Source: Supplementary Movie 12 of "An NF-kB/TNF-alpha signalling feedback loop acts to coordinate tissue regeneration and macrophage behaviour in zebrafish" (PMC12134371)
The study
The authors cut the tailfin of living, anaesthetised zebrafish larvae, film macrophages by time-lapse microscopy, and test what NF-kB and TNF-alpha signalling do in their response and in fin regrowth.

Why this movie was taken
It belongs to a set comparing wild-type, heterozygous and mutant larvae for tnfrsf1a, which encodes TNF receptor 1A (allele sa8496, a splice-site mutation). The supplementary legend calls this larva a mutant; the movie numbering in the main text is shifted, so it could instead be a heterozygote. Macrophages are magenta (probably the fms:gal4; UAS:NfsB-mCherry reporter used in the study). The injury is at the bottom. Coloured lines are Imaris tracks of selected macrophages, coloured by time (bar at lower right); whole tracks are drawn from the first frame, so they are not cells. The grid and box are software axes, of unstated spacing; the inset at lower left is an overview. The clock runs from 0 to about 4 h 7 min.

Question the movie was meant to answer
How do macrophages move after tailfin injury in a larva of this genotype, in path, speed and direction?

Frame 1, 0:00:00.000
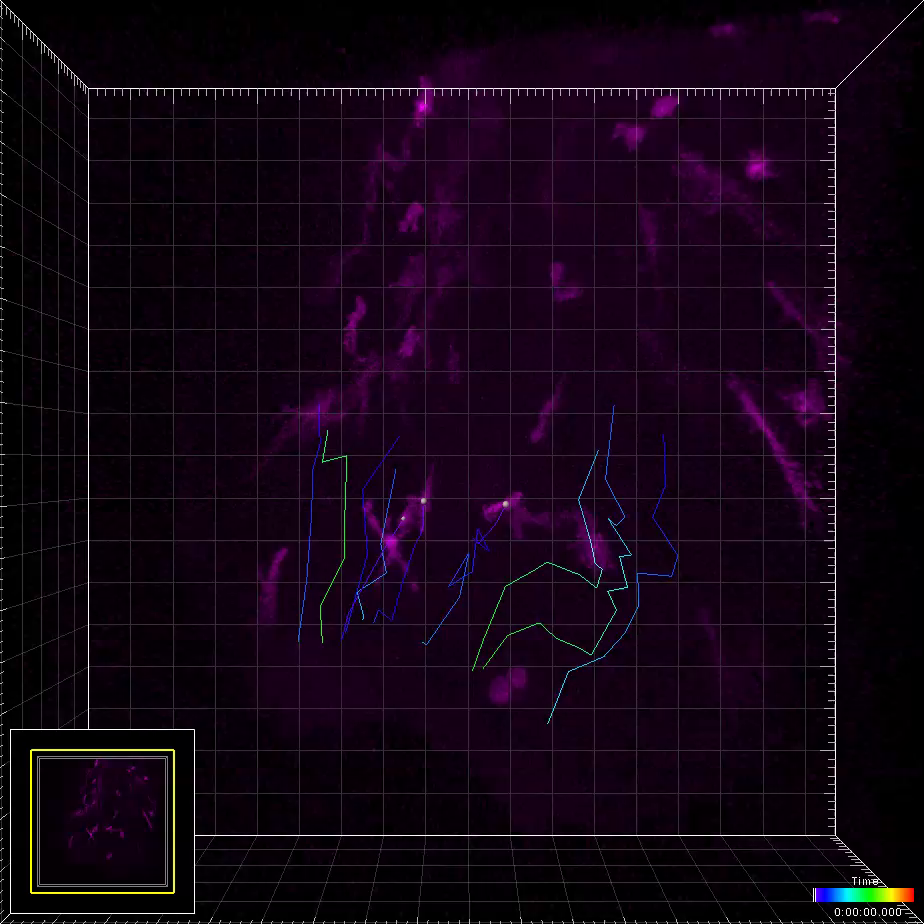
The system is the cut tailfin of a living zebrafish larva and the macrophages that patrol it. Normally these cells creep through the thin fin and along the caudal tissue, extending processes to sample their surroundings. In other zebrafish work, wounded cells release signals such as hydrogen peroxide, ATP and chemokines, which draw in neutrophils first and then macrophages. The macrophages clear debris, and some switch on TNF-alpha, which acts through TNF receptor 1 on fin cells, and perhaps on leukocytes, to support regrowth. This larva carries the tnfrsf1a splice-site allele, reportedly as a mutant, so its macrophages test whether migration to the wound needs that receptor. One larva cannot settle this without its siblings.

At clock zero, recruitment looks early or incomplete; the time since cutting is not given. Most reporter-positive macrophages still lie well back from the injury, toward the trunk and along the fin margins. Some are stretched thin, probably squeezed along tissue planes, while those midway to the wound are branched, with several arms, as expected of cells probing the matrix. Only two rounded cells sit close to the injury, perhaps early arrivals or residents. Three macrophage positions are already being tracked in the midway group, but a single frame cannot show their speed or direction.

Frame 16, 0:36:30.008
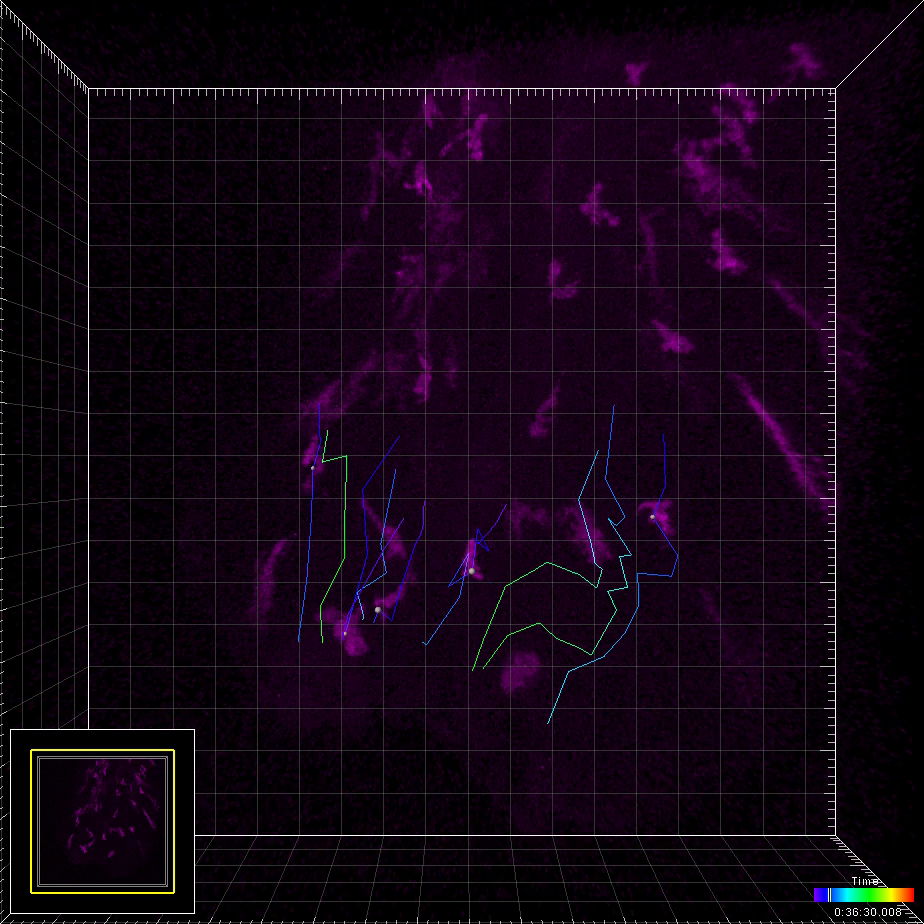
Macrophages are now being recruited: motile cells move down the fin toward the cut while new ones arrive from the trunk. On one flank, two midway cells run toward the wound, the faster covering about two body lengths in its first 12 minutes before slowing near the injury. A third follows a similar route from farther back, suggesting a shared attractant gradient or tissue corridor. The central macrophage reverses and gains less ground, perhaps because its cues are weaker or conflicting. On the opposite side, a cell probably left the fin margin, moved inward, then turned toward the wound.

Several spindle-shaped and V-shaped cells barely move, so my earlier suggestion that stretched cells were squeezing along tissue planes looks doubtful for these. They could be resident macrophages or, since fms is also expressed in xanthophores, pigment cells. The two rounded cells by the wound now form one mass, touching or overlapping in projection. If this larva is a mutant, some directed recruitment survives without normal TNF receptor 1.

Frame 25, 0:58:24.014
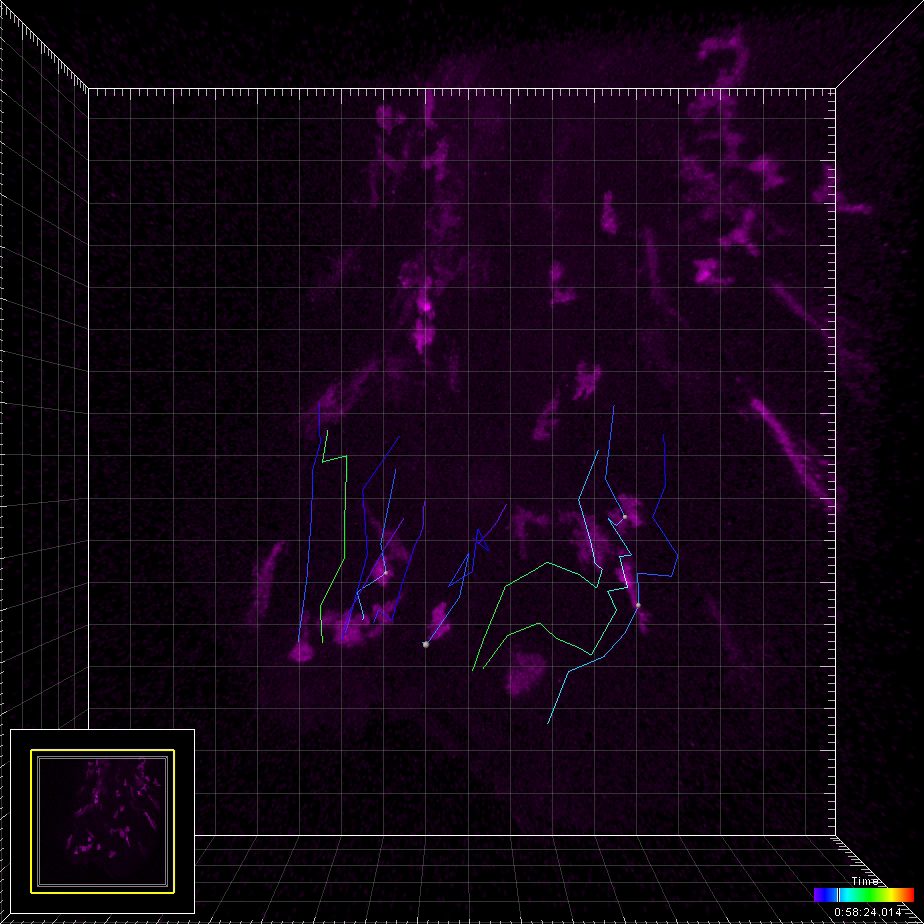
Recruitment continues as a relay: early responders settle near the injury while others advance from the caudal tissue. Along one fin flank, a macrophage runs almost straight to the wound, about five body lengths in under half an hour, and rounds up there, as if exchanging migration for local work such as phagocytosis, though no uptake is visible. Another leaves the caudal tissue, crosses a paler stationary cell and lies just short of the cluster near the wound, where earlier arrivals barely advance. The central macrophage doubles back again before making a late run to the wound region, so its earlier reversals delayed its advance rather than preventing it.

On the opposite side, one cell detours sideways before stretching toward the injury, and a second follows from farther back. Behind them, a branched macrophage passes close to the stationary V-shaped cell near the trunk and keeps going. Thus nearby cells differ in motility, probably reflecting cell type or state more than a barrier in the tissue. If this is a mutant, reduced TNF receptor 1 function still permits both direct and wandering approaches; judging speed needs siblings.

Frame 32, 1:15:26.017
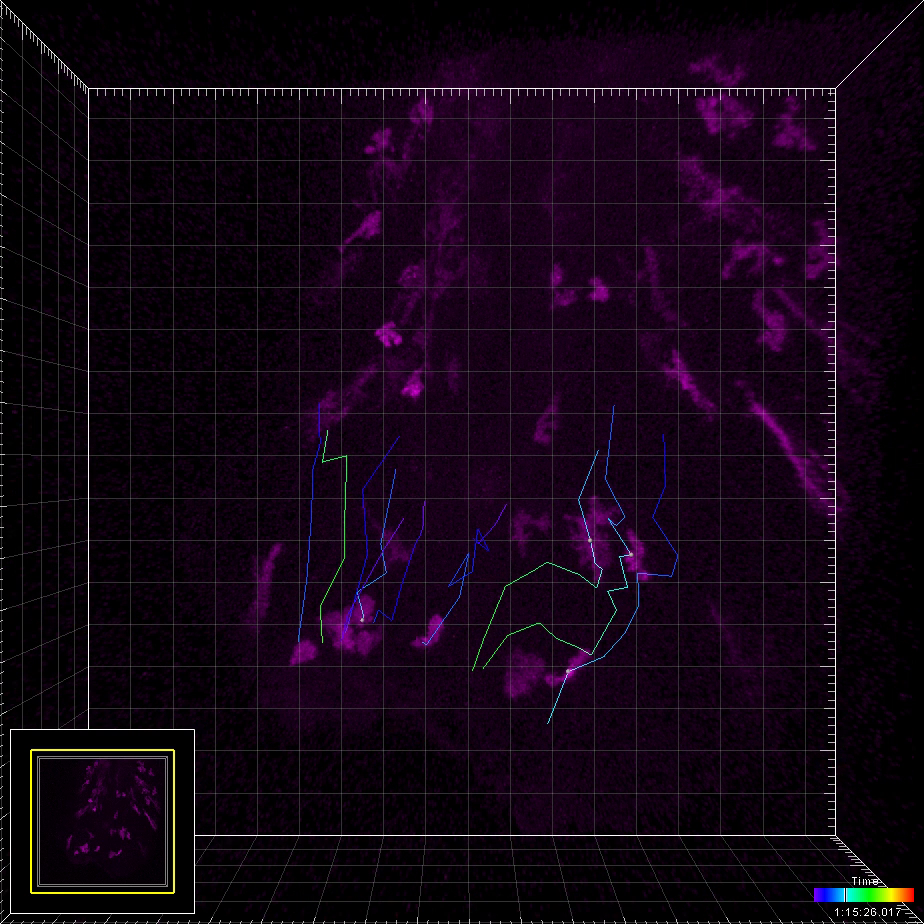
Recruitment is now being fed from the rear while the front settles. On the flank where cells had wandered, the lead macrophage curves inward and its tip meets the rounded mass beside the wound. It may be drawn by the wound or by signals from macrophages already there, and these frames cannot separate the two. The branched macrophage behind it advances about three body lengths, quickest at first, then overlaps a nearly stationary cell. Its neighbour hesitates and gains little, so cells in the same tissue advance at different rates.

On the other flank, a straggler joins the wound cluster, while earlier arrivals and the central macrophage mostly hold position.

Nearer the trunk, two touching macrophages separate, and another descends, then stretches thin as it moves. Elongation is therefore compatible with migration; persistent immobility, not shape, makes the fixed spindles suspect. Another macrophage stops and compacts beside a stationary cell, possibly to sample it. If this is a mutant, continued supply and homing tolerate impaired TNF receptor 1.

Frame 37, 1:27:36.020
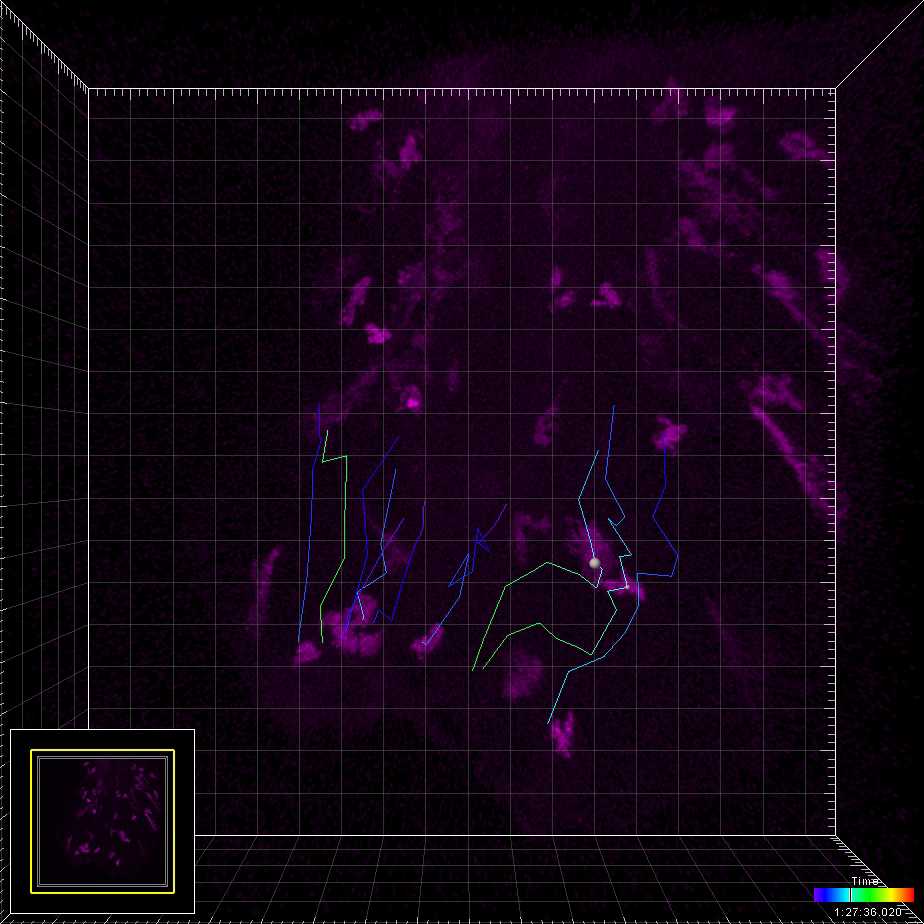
Recruitment now reaches past the rounded mass: the lead macrophage leaves it and pushes into the longer part of the fin stump beyond. The cut edge is stepped, so this cell, although the farthest from the trunk, is still about one and a half body lengths from the edge, and the outermost cell of the wound cluster lies nearer to its own stretch of cut. The leader makes nearly all of this move in the first five minutes, stretched along its path, then stops and gathers into a compact, branched shape. The earlier contact was therefore a brief stop or a chance overlap, and wound cues probably outweighed any attraction to that mass. Its track ends as the cell stops, so the path records its approach but not its later behaviour.

The two followers advance less, one turning sideways as it stretches, while the cells clustered near the wound on the other flank hold position.

Farther back, supply continues unevenly. One stretched migrant shortens into a branched cell and then creeps onward, showing that shape changes with migratory phase. Another elongates toward the injury, then compacts against the fixed spindle, which does not move. If this is a mutant, migration beyond the first contact near the wound survives impaired TNF receptor 1.

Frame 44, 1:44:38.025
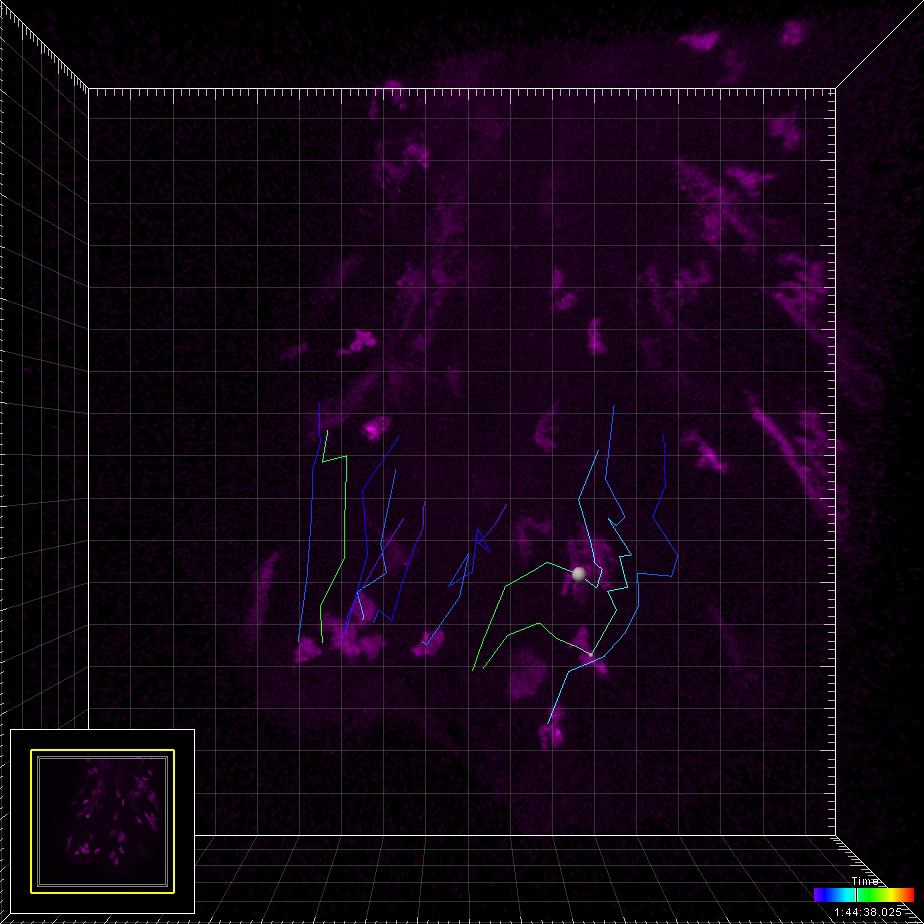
Recruitment slows at the front, while macrophages farther back spread out along different routes. The leader stays in place and only reshapes itself, so reaching the wound region seems to end its directed run. Of its two followers, one edges forward and then slips back toward the midline. The other advances slowly, then covers about a body length late in the interval, drawing level with the rounded mass. This stop-and-go movement probably reflects cycles of protrusion and adhesion, or local matrix, more than a steady response to one gradient.

Midway up the fin, a macrophage leaves a stationary neighbour, stretches toward the wound, then shortens lower down. Another extends toward the fin margin and its body follows, so not every motile cell is heading straight for the injury; it may be patrolling.

Beside the fixed spindle, the compacted cell passes to its outer side, so that contact was temporary. Other cells appear at the trunk end, keeping up supply. If this is a mutant, impaired TNF receptor 1 still permits such mixed motility.

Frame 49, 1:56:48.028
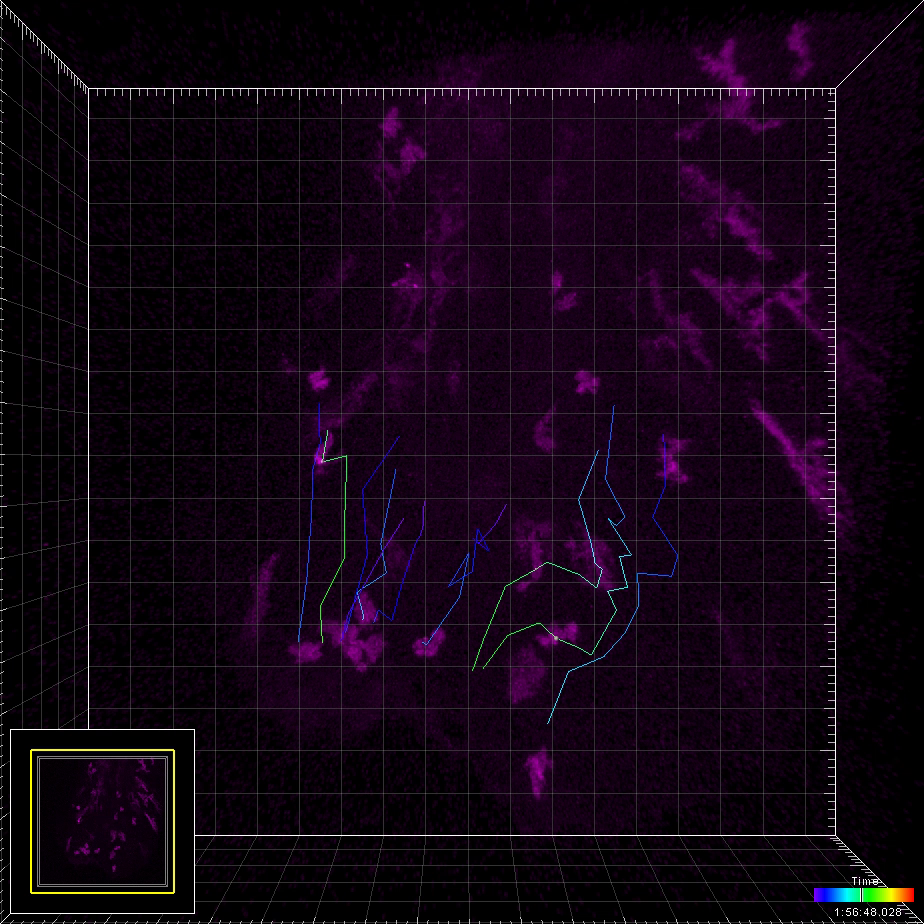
Recruitment restarts at the front: the leading macrophage advances about another body length toward the cut, so my earlier suggestion that its directed run had ended was wrong; it had only paused. Its followers instead turn toward the midline. One stretches sideways above the rounded mass and slips slightly away from the wound, while the other moves inward until it overlaps a stationary, paler cell. They may be following a local cue, steering around tissue, or searching where the wound gradient is shallow.

On the opposite flank, two macrophages shift outward and then a little toward the injury, the lower moving fastest in the first five minutes. They now lie near the start of the earlier straight run to the wound, supporting a shared corridor or guidance cue there. Midway up the fin, other cells stretch as they move, then compact, while more enter from the trunk. The established wound cluster only reshapes, consistent with retention at the injury.

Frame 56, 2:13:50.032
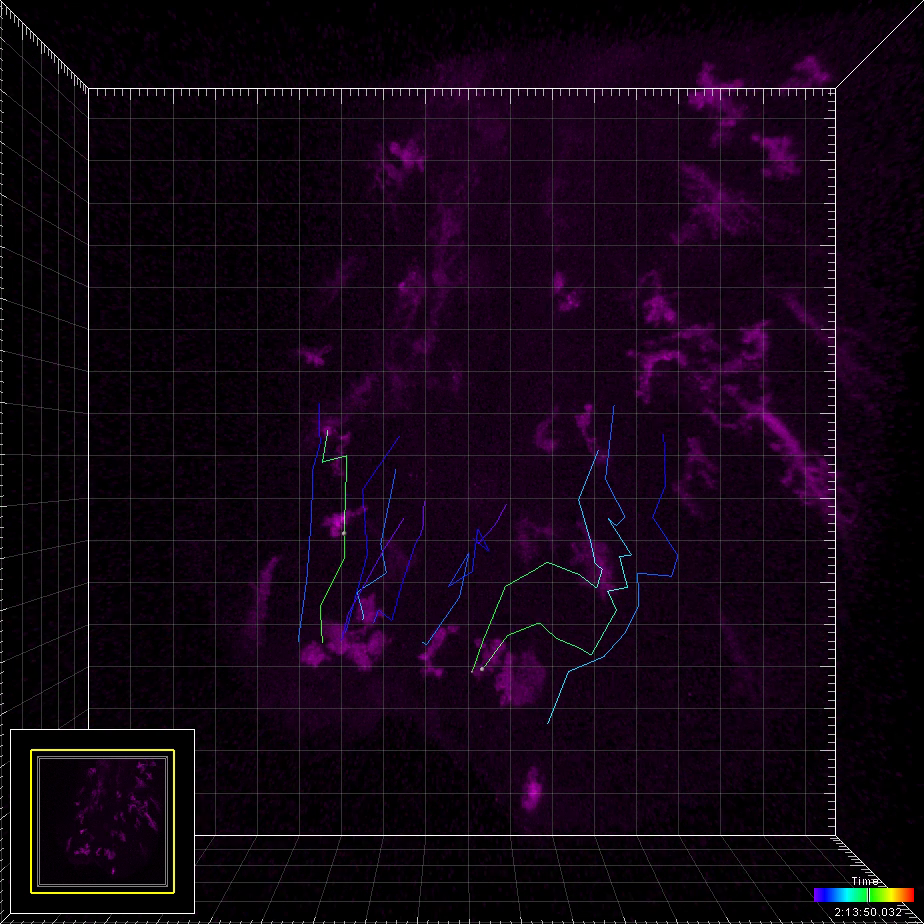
Recruitment resumes among cells that had turned aside: both followers now skirt the trunk-facing side of the rounded mass, meet and then turn toward the wound. One comes to lie along the mass's midline edge as a branched streak, and the other, which has left the paler stationary cell, ends just behind it. Their inward turn now looks more like steering around that mass than failed guidance, and their routes converge, so a shared cue or tissue path is likely, though contact between the two could also play a part.

On the opposite flank, the lower macrophage steps sideways, then runs toward the wound before slowing. The macrophage behind it moves into the place it vacated, and a third cell takes up position farther back. This succession fits a shared route or local cue, though no contact-dependent following is shown.

The leader barely advances but now lies within a body length of the cut, and the wound cluster holds. Near the trunk, macrophages slide off a pale, fan-shaped cell that has been fixed there from the start, and gather below it as an overlapping branched group, so individual paths there are uncertain. If this is a mutant, homing after detours survives impaired TNF receptor 1.

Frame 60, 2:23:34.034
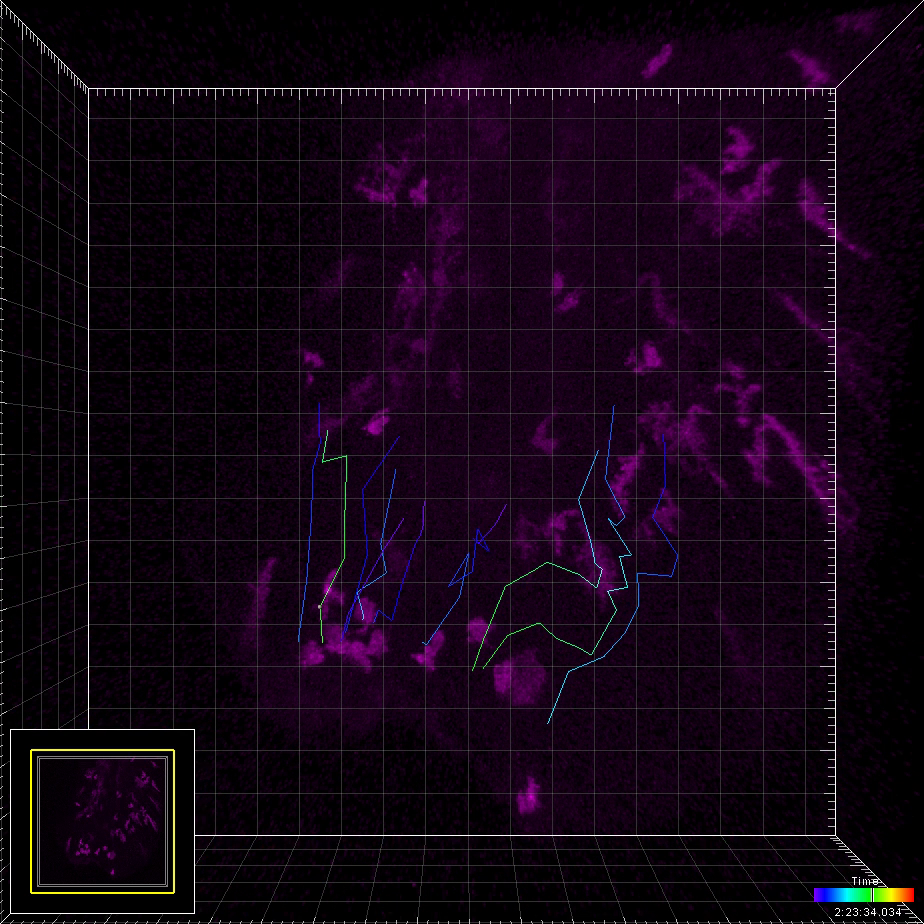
Recruitment enters a new pulse from the rear: several macrophages on the flank that earlier supplied the leader leave the caudal tissue toward the wound. One branched cell advances two to three body lengths and stretches along its path. Another descends and turns toward the midline, probably ending over the paler stationary cell. A third pulls away from a fixed, curved cell that stays behind, showing again that immobility belongs to particular cells and does not reflect blocked tissue.

On the opposite flank, the lower macrophage first inches forward, then runs to the edge of the wound cluster. The cell behind it instead steps toward the midline, weakening my suggestion of a shared route. The two followers beside the rounded mass draw in their arms and round up separately, one pressed to the mass's midline edge and one about a body length behind it. They have settled short of the cut, perhaps held by local cues, while the leader holds.

Near the trunk, another macrophage descends onto the stationary fan-shaped cell. If this is a mutant, such late recruitment does not require normal TNF receptor 1.

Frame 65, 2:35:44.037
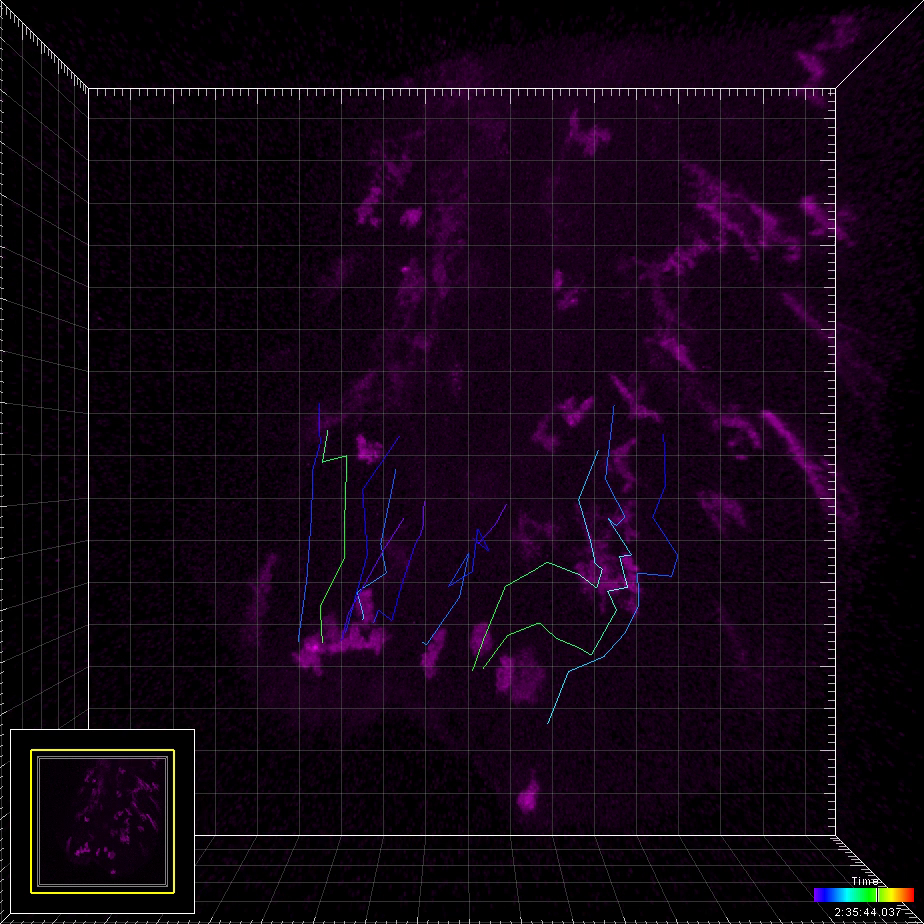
Recruitment continues, with one macrophage reaching the wound while a reserve gathers behind. The runner on the flank of the wound cluster enters the group within about seven minutes, then can no longer be separated from it, consistent with retention at the injury. The leader and the cells by the rounded mass only reshape.

On the opposite flank, branched macrophages advance and overlap about midway to the wound, making identities uncertain. They may be slowed by tissue or held by a shared cue. One moves out toward the fin margin, and another now lies beside the stationary V-shaped cell, so advance is not uniformly wound-directed.

Near the trunk, a macrophage travels inward and toward the wound. Over the stationary fan-shaped cell, mobile macrophages string out as a branched chain reaching the fixed curved cell, so the next supply is moving along the caudal tissue while both fixed cells stay. The fixed spindle stands alone again after its neighbours move off.

No drawn track seems to extend beyond this time, so the tracks probably miss late recruits. If this is a mutant, impaired TNF receptor 1 still permits supply and retention.

